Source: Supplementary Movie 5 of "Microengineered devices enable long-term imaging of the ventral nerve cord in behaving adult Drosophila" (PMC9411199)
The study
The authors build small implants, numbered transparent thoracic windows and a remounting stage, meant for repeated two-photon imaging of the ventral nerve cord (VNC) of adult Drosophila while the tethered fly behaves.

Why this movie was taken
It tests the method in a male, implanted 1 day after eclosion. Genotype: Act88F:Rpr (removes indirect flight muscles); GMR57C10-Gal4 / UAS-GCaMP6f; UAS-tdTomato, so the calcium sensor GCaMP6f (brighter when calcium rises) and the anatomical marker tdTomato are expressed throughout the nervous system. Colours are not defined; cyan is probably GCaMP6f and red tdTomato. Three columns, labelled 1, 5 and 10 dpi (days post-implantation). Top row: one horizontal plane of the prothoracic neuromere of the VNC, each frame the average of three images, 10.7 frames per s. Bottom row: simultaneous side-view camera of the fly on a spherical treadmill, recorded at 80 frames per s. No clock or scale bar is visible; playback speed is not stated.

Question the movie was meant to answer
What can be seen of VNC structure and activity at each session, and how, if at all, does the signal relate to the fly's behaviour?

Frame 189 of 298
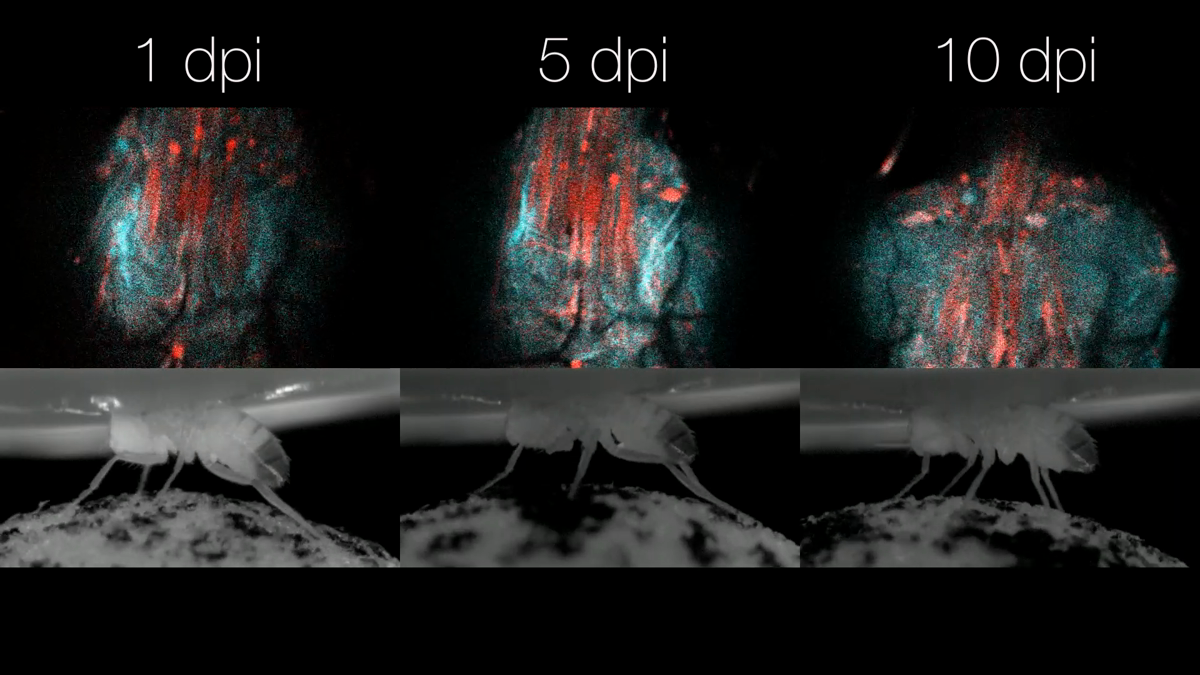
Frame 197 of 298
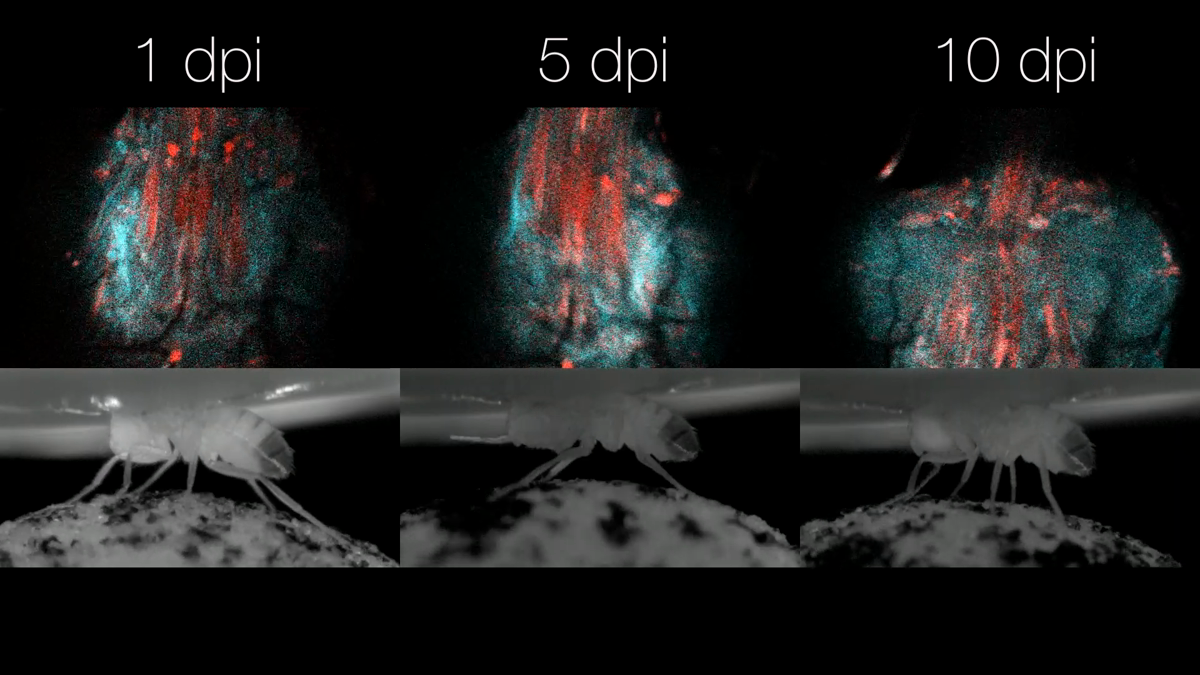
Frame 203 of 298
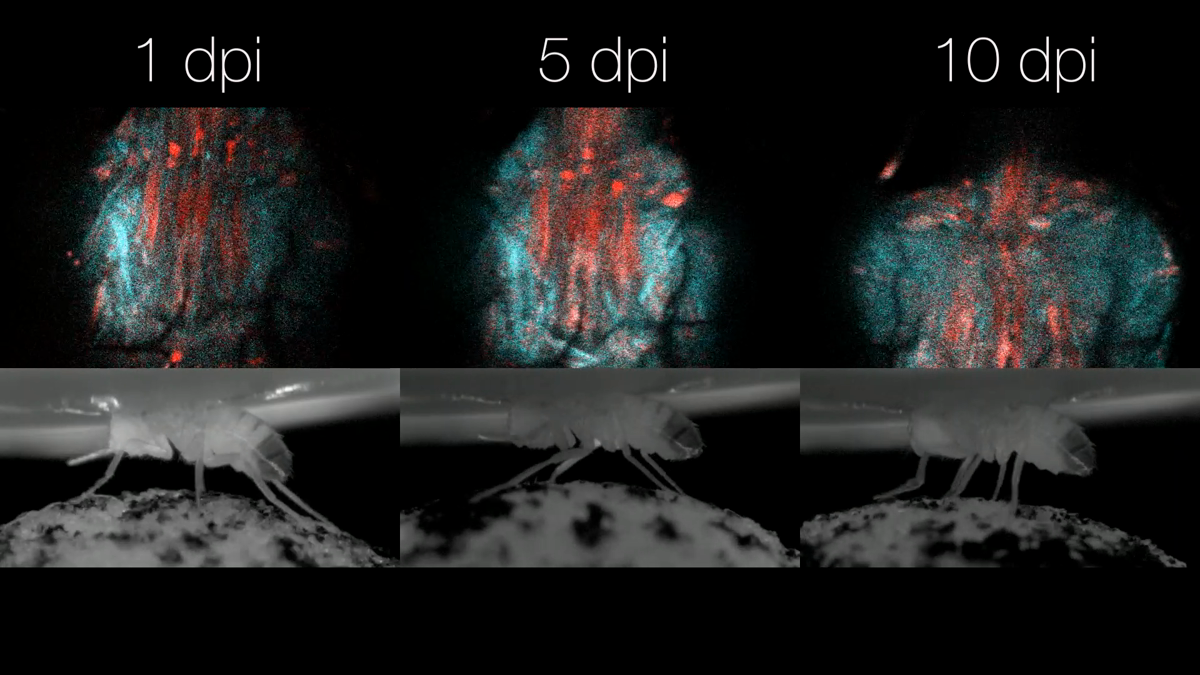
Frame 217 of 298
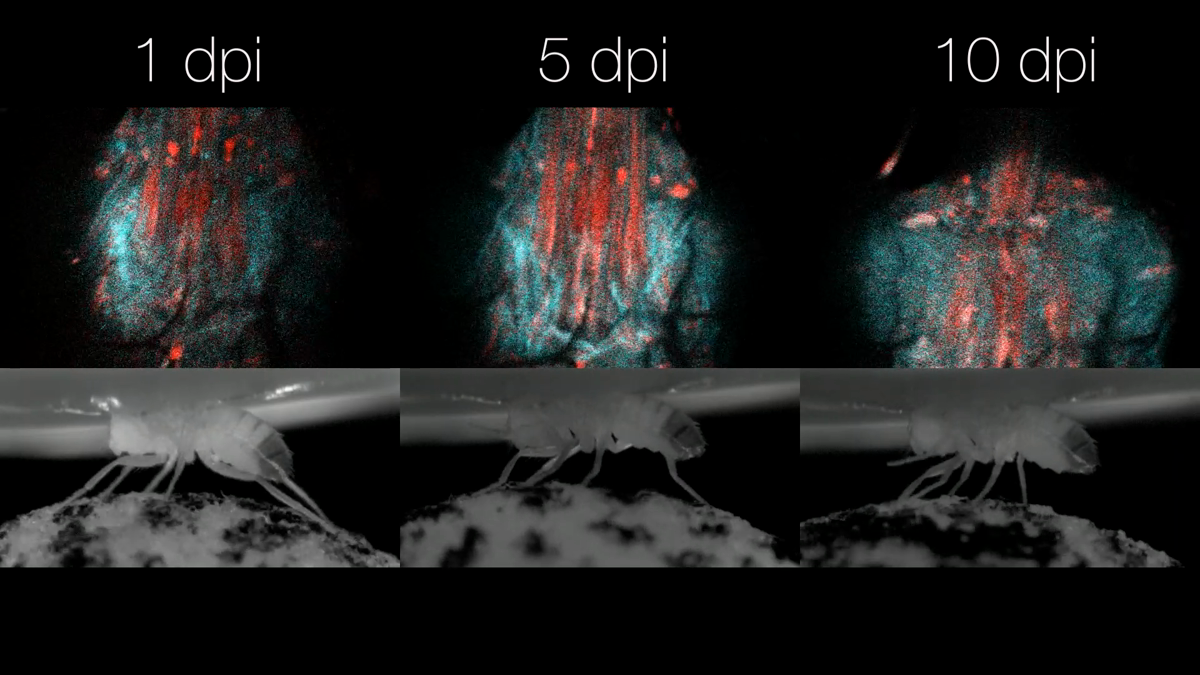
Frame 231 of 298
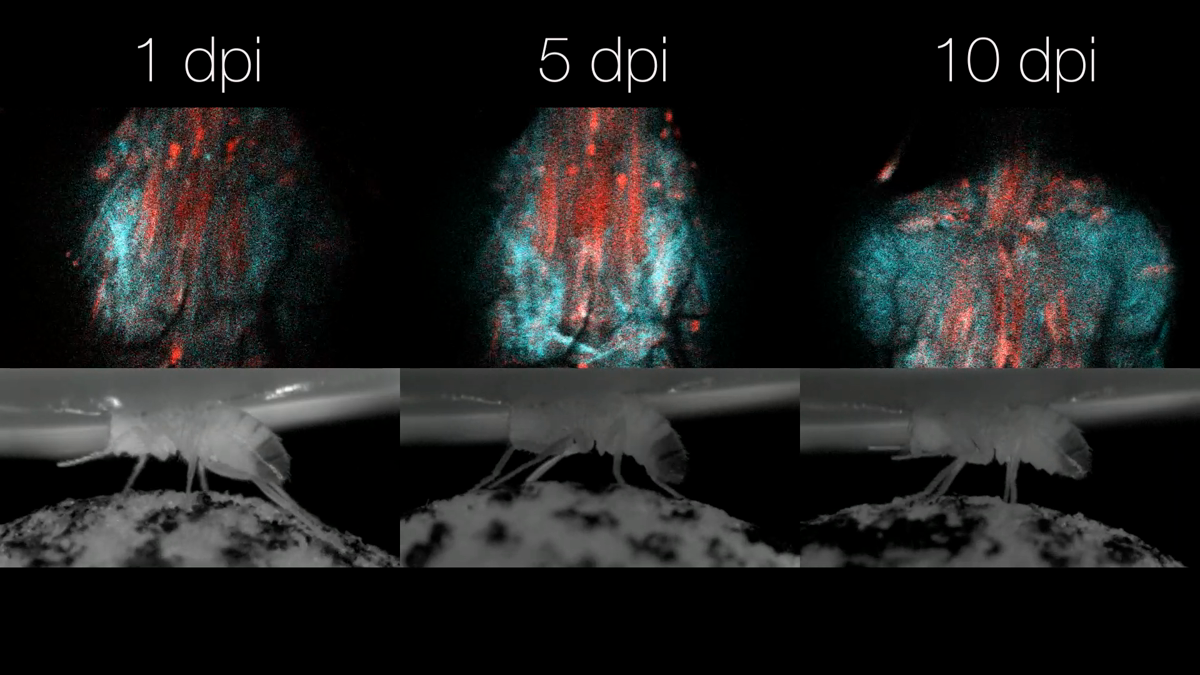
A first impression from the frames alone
A posterior crossing pathway becomes GCaMP6f-bright and stays so into the foreleg-lifting phase. Seen: through frame 179 this region shows at most a faint patch, even in views with similar tdTomato anatomy. A short strand appears at 189-197, before and during the straight foreleg reach. A bright strand crosses the midline from 203, is strongest near 230-231, is clear again at 253-281 and fades or blurs at 289-298. The notes find no matching tdTomato rise. Inference: a commissural bundle may have raised calcium during a switch from walking to backward stepping and foreleg lifting. Because the first strand precedes the reach, it might reflect preparation or a descending command rather than feedback, but the cord shifts at that same moment and could have exposed it. The pathway lies at the edge of the field, so its source is cut off.

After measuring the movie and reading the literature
A crossing nerve-cord fibre brightens when walking reverses
In one male fly, a fibre crossing the midline behind the front-leg centre of the nerve cord showed raised calcium signal for about three seconds as walking gave way once to backward stepping and then stillness with forelegs held up; the same fibre had flashed briefly in that fly four days earlier, so it is not special to that moment.

What cannot be decided comes first: there is no volume, no second animal and no cell label, and the sustained event happened once in one fly. Cause, cell type and signalling direction are untested.

What is seen is solid for one fibre. Near the border behind the foreleg neuromere at 5 dpi, a '\' strand crosses the midline. Aligned on tdTomato only, its GCaMP contrast is 15 +/- 4 in 67 early images and 69 +/- 19 in 35 late ones; 34 of 35 late images exceed every early one. Was it merely moved into view? Early images with matching red anatomy stay near 11-18 while late ones reach 74-87, at two reference depths. Red on the strand does rise, against the first reader. But when images with equal red strand contrast are compared, green is still 18 early (n=20) against 59 late (n=15), without overlap. So calcium is the best reading. Nearby left neuropil rises too, 102 to 148 in green against 100 to 105 in red, so the fibre is part of a wider change.

A second, mirror-slanted '/' strand is what appeared at 189-191. It does precede the visible foreleg reach at 197, yet the cord has already jumped, so movement had begun. Only 20 of 35 late images beat its early maximum, and a bright edge patch sat near there at 43-56. I therefore withdraw a firm claim of a pair with ordered onset, and the command idea is not supported.

The ball moves forward on average before 187, backward at 194-246, and slows while forelegs stay up. Brightness persists in stillness and does not follow ball speed (rho 0.17). Posture or state fits better than backward stepping (inference), but one transition cannot separate them.

The fibre is not exclusive to this moment. At 1 dpi the same site flashes in 8 of 107 images, five episodes, clear at 49, 60 and 295 and faint at 133 and 155, during stepping and foreleg extension. Red there varies somewhat, and ball direction is unusable. At 10 dpi the site is out of view; 0 of 2 other movies offered a fair test.

The paper cites this movie only as showing that males can be recorded; Fig. 1 and Supplementary Figs 7 and 10 show no such activity. The nearest work images the same neuromere in walking flies and backward-walking descending axons; crossing proprioceptive and state-coding ascending cells are known. This is an unidentified new case of a known kind.

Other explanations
1. Exposure by depth shift or deformation: about 12% as main cause for '\', about 40% for '/'. For: shift at 189, red rise, dips at 247 and 289. Against: red-contrast matching leaves a threefold green difference; two depths agree. A volume is the missing test.
2. Green-to-red bleed-through explains the strand's red rise: about 60%. For: slope 0.5 of green. Against: broad ROIs show only 4-7 red for 44-46 green; 1 dpi red changes little.
3. Descending command such as MDN: about 10%. For: timing near reversal; MDNs become active before backward episodes (PMC6197219). Against: persists in stillness; flashes during stepping; movement already begun.
4. Crossing proprioceptive interneurons such as 10B alpha or 9A: about 25%. For: 10B cells run T1 to contralateral T2 (PMC8665017). Against: vibration/movement cells should not stay high in stillness.
5. Ascending posture or state neurons: about 25%. For: foreleg and turn ascending neurons (PMC10076225). Against: no connection to the neck connective is seen.
The rest is unidentified. 3-5 are inference from reading; this movie tests none of them.
6. Noise, saturation or splicing: <2%. The strand is present in 34 of 35 distinct images; the same filter gives 26 early and 76 late.

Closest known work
NEAREST: PMC6197219 (passages opened). Same: pan-neuronal GCaMP6s/tdTomato imaging of the prothoracic neuromere in walking and grooming flies, with MDN activity before spontaneous backward episodes. Differs: MDNs imaged in the connective; the passages read do not describe a midline-crossing fibre at T1/T2. It also warns that roughly 1 s decay prevents proving that a signal comes first. Left as new: only that such a fibre, unidentified, stays bright through one reversal and foreleg-raised stillness.
PMC7710706 (passages opened): over 30 MDN-responsive cell types, mostly T3, by optogenetics.
PMC10076225 (passages opened): ascending neurons for walking, rest, turning and foreleg behaviour, imaged in the connective.
PMC8665017 (passages opened): 10B alpha crosses T1 to contralateral T2; 9B alpha takes contralateral input; tested with passive leg movement and optogenetics.
PMC9605690 (title and abstract only).

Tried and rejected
Exposure-only for '\': rejected as main cause by anatomy matching and red-contrast matching. My own first claim of a clean left-right pair with ordered onset: narrowed, because '/' overlaps its early range. My 'red flat at 1 dpi': withdrawn. One strand throughout 189-298: rejected, slants differ. Strand-only event: rejected. Locked to ball speed: no correlation. Off before 189 in this animal: rejected, 1 dpi flashes. First registration included the grey camera strip and was redone. Movies 3 and 4 gave no usable homologue.

